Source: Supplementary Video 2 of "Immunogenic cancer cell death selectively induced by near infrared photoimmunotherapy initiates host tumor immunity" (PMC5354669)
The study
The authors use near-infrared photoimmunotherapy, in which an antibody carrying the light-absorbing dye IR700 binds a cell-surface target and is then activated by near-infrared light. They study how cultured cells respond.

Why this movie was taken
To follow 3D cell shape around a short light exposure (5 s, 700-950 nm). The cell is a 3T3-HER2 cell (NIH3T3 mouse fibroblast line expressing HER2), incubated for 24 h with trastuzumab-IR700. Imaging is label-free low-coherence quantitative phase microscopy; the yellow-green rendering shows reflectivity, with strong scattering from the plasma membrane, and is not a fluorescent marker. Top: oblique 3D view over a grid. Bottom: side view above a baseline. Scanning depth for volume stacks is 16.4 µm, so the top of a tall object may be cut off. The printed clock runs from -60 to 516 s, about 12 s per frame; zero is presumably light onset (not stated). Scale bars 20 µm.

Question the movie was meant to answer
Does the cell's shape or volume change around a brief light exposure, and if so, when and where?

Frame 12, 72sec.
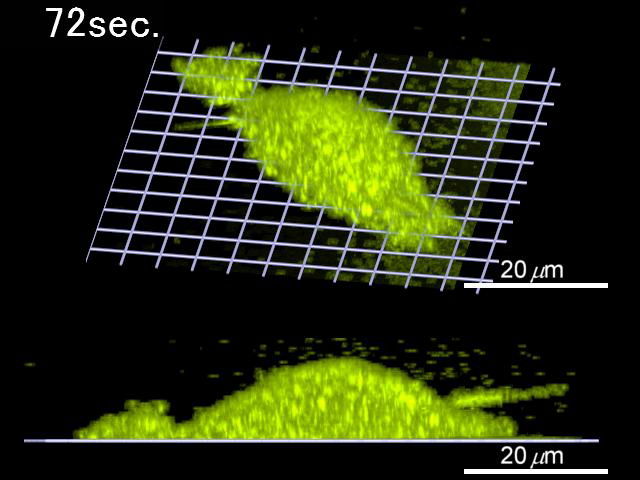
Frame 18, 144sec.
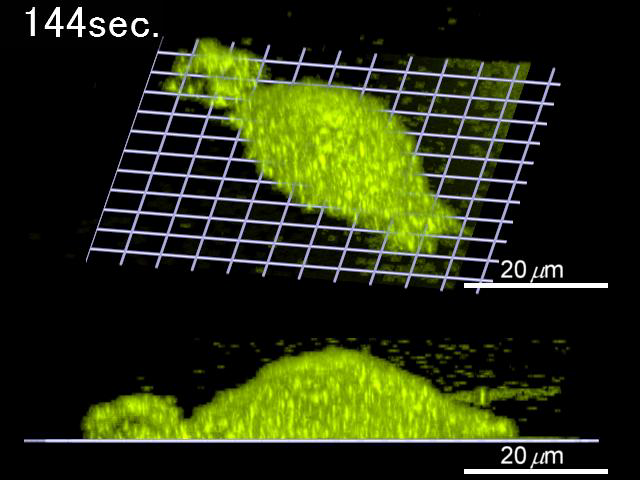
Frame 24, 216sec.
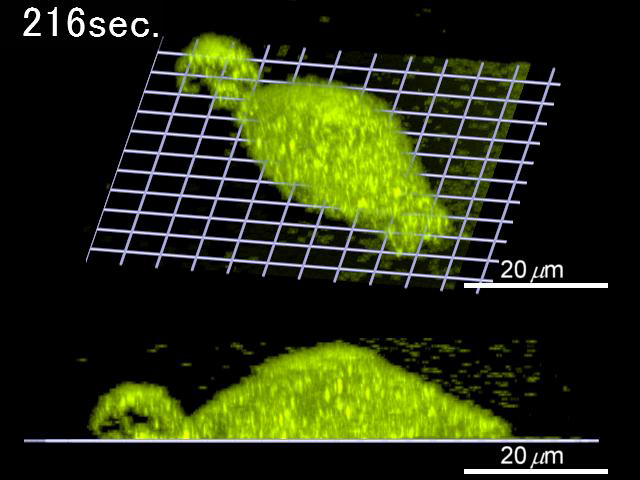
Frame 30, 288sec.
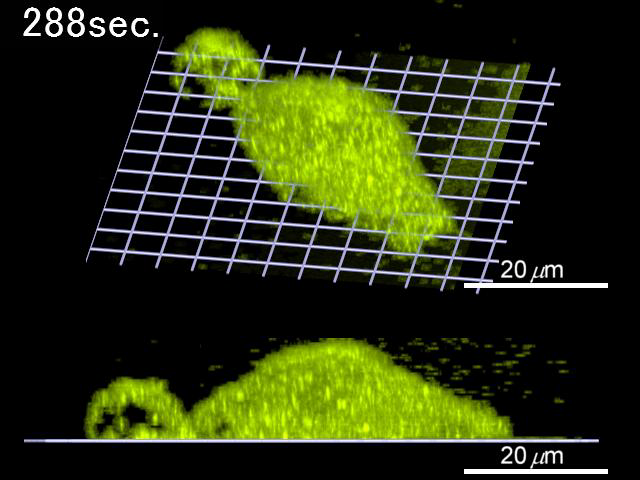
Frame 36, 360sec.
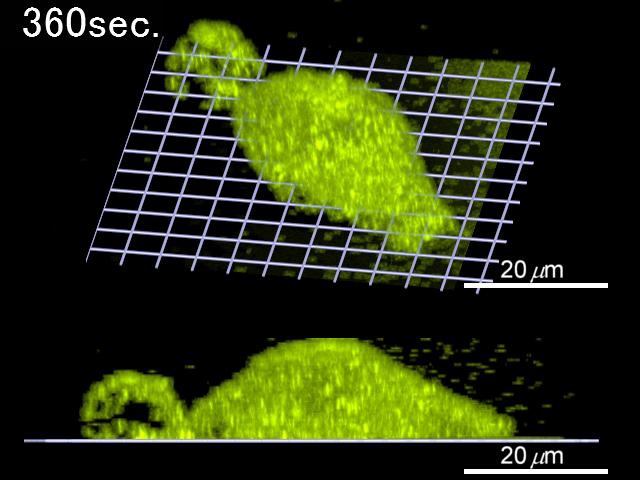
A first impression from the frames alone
Two parts of one cell swell on different schedules: the body domes from about 24-36 s, while the lobe waits until about 84-108 s, then hollows and balloons for the rest of the movie. Seen: the body rises smoothly and stays filled with scattering material. The lobe first spreads as a thin wedge, then rounds, shows a weakly scattering hollow from about 120-132 s, and still gains height around 500 s. The neck stays narrow throughout. Inference: a single well-connected osmotic compartment would be expected to respond more uniformly. The neck may restrict exchange, or the lobe may have weaker cortex, a higher membrane-to-volume ratio or more HER2 conjugate. A neighbour's margin is not excluded. The body may be porous solid-like cytoplasm that swells slowly, while the lobe's membrane parts from its cortex and fills with fluid.

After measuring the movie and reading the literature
Cell end balloons after its body swells
In the one cell filmed after a five-second light pulse, the main body swells almost at once while one end lags by about a minute and then balloons into a weakly reflecting blister, a sequence that the same laboratory's papers already largely describe.

In the single cell filmed after a 5 s pulse (1 of 1), body and end lobe do swell on different schedules. No other movie times this cleanly, and the cause cannot be tested because no membrane, actin or cytosol marker was imaged in this cell.

Seen. Fitted onset is near zero for the dome and for the flank beside the neck, but 52-67 s for lobe area; four thresholds and two windows keep the order. At 72 s the flank has gained 35 % and the lobe 11 %; they meet near 132 s and finish at 199 and 300 %. The lobe core dims from 132-144 s and is about half dark by 490 s; the body core is not. No frames are repeated.

Against or limiting. Part of the lobe rises at 31-36 s and peak lobe height shows no clear lag. Its edge moved outward before light, the dome is clipped from about 276 s, and the neck grows taller.

Other movies. In Video 1 both tapered ends grow and darken inside while the centre stays filled, without a comparable neck, though its slab prevents fair timing. In Video 5 a round cell is 14 % larger in area before blebs appear, and the blebs approach body-level GFP. Video 6 swelled with no clear bleb. So late blebs or hollows occur in 2 of 3 treated, lit cells without dextran. The dextran cell (centre 3.7-4.6 µm throughout) and the dye-free cell do not balloon, one cell each.

Inferred. The simplest reading is swelling followed by blebbing at a vulnerable margin, with cytosol poor in scatterers making the hollow look emptier because steep walls reflect little light back. Slow fluid supply, neck isolation and a neighbour's margin remain possible, in falling order of likelihood.

Known. The source prints this lobe in Figure 1Ab and states swelling within 30 s and blebs within 3 min, without comparing regions. The nearest paper, PMC5732807, uses this cell line and method and reports deformation and bursting at both ends of the long axis, blebs in the outer fourth and uniform conjugate. It calls 3T3 blebbing simultaneous with swelling, which goes against a general delay. What remains new is a regional lag of about one minute in one cell, so I score it low. Onset times of body and ends in many cells, with membrane, actin and cytosol markers and varied pulse length, would decide whether it is a rule.

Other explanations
1. The neck isolates the lobe osmotically (about 8 %). For: the flank beside it swells at once while the lobe waits. Against: Video 1's ends darken and grow without such a neck (1 cell); this neck gets taller. GFP entry into Video 5's blebs is indirect, from another cell.

2. Poroelastic cytoplasm delays fluid to the end (about 12 %, and could add to the best guess). For: PMC13008352 reports pressure gradients lasting minutes; in Video 6 the middle widens 5, 10 and 14 % at frames 24, 40 and 60 while the lower end changes 2, 0 and 6 % (two-dimensional, small, n = 1). Against: water should enter across the whole damaged membrane, lobe included. Not separable here.

3. More HER2 conjugate at the lobe (about 3 %). Against: the follow-up reports homogeneous conjugate, and more dye predicts an earlier response. Untested in this cell.

4. The lobe is a neighbour's margin (about 7 %). For: it lies at the field edge and reaches past the grid. Against: continuous with the body, and shown with it in Figure 1Ab. Not excluded.

5. Loss of steep walls in reflection explains the darkness alone (about 15 %, separate from the others). It cannot give the height rise of about 4.7 to 11.1 µm. Small dark spots also appear in untreated Video 4 (fill never below 0.94).

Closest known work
Nearest: PMC5732807 (opened), same group, method and cell line. SAME: spindle cells swell and bleb; blebs enlarge and merge; both sides of the long axis deform and burst; damage lies mainly in the outer fourth; conjugate is homogeneous; peripheral tension and weaker cytoskeleton are suggested. MDA-MB468 cells reach maximum volume before blebs form at the lamellae. DIFFERS: 48-76 s light; 3T3/Her blebs called simultaneous with swelling; no body-versus-end curves and no hollow. LEFT AS NEW: only the roughly one-minute end lag after a 5 s pulse, in one cell.

PMC3758302 (opened), neurons: swelling and blebbing are distinct, blebs being bilayer detachment; different insult.

PMC13008352 (opened): sustained pressure gradients, and large delaminating blebs after fluid injection; bears on rival 2.

PMC8293990 and PMC6294780 (not opened): pyroptosis, swelling and lysis.

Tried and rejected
- Piecewise-linear onset fits put body onset before the pulse (rise is saturating); replaced by delayed exponentials.
- A moving lobe boundary biased lobe area; replaced by fixed windows.
- 98th-percentile lobe height shows no clear lag; dominated by irregular peaks, but reported as against.
- The opposite end of the main cell is masked by a filament until about 190 s.
- Video 1 zone onsets: right end appears at about 29 s after the centre has risen, but the slab hides the lowest ~3 µm, clips the top, and frames 34-38 repeat, so not counted. Full-depth before/after heights rise 1.9-fold at the right end and at least 1.5-fold in the centre (centre clipped by my window), so the two parts differ in extent, but timing is not shown.
- Video 5 bleb segmentation failed at 195-245 s although blebs are visible; only 115-165 s used.
- Video 6 upper tail lost by the threshold; only middle and lower end used. Video 4 absolute heights in a check used a wrong baseline; a check values used (centre 8.9 to 8.7 µm, right flank 4.3 to 3.4 µm).

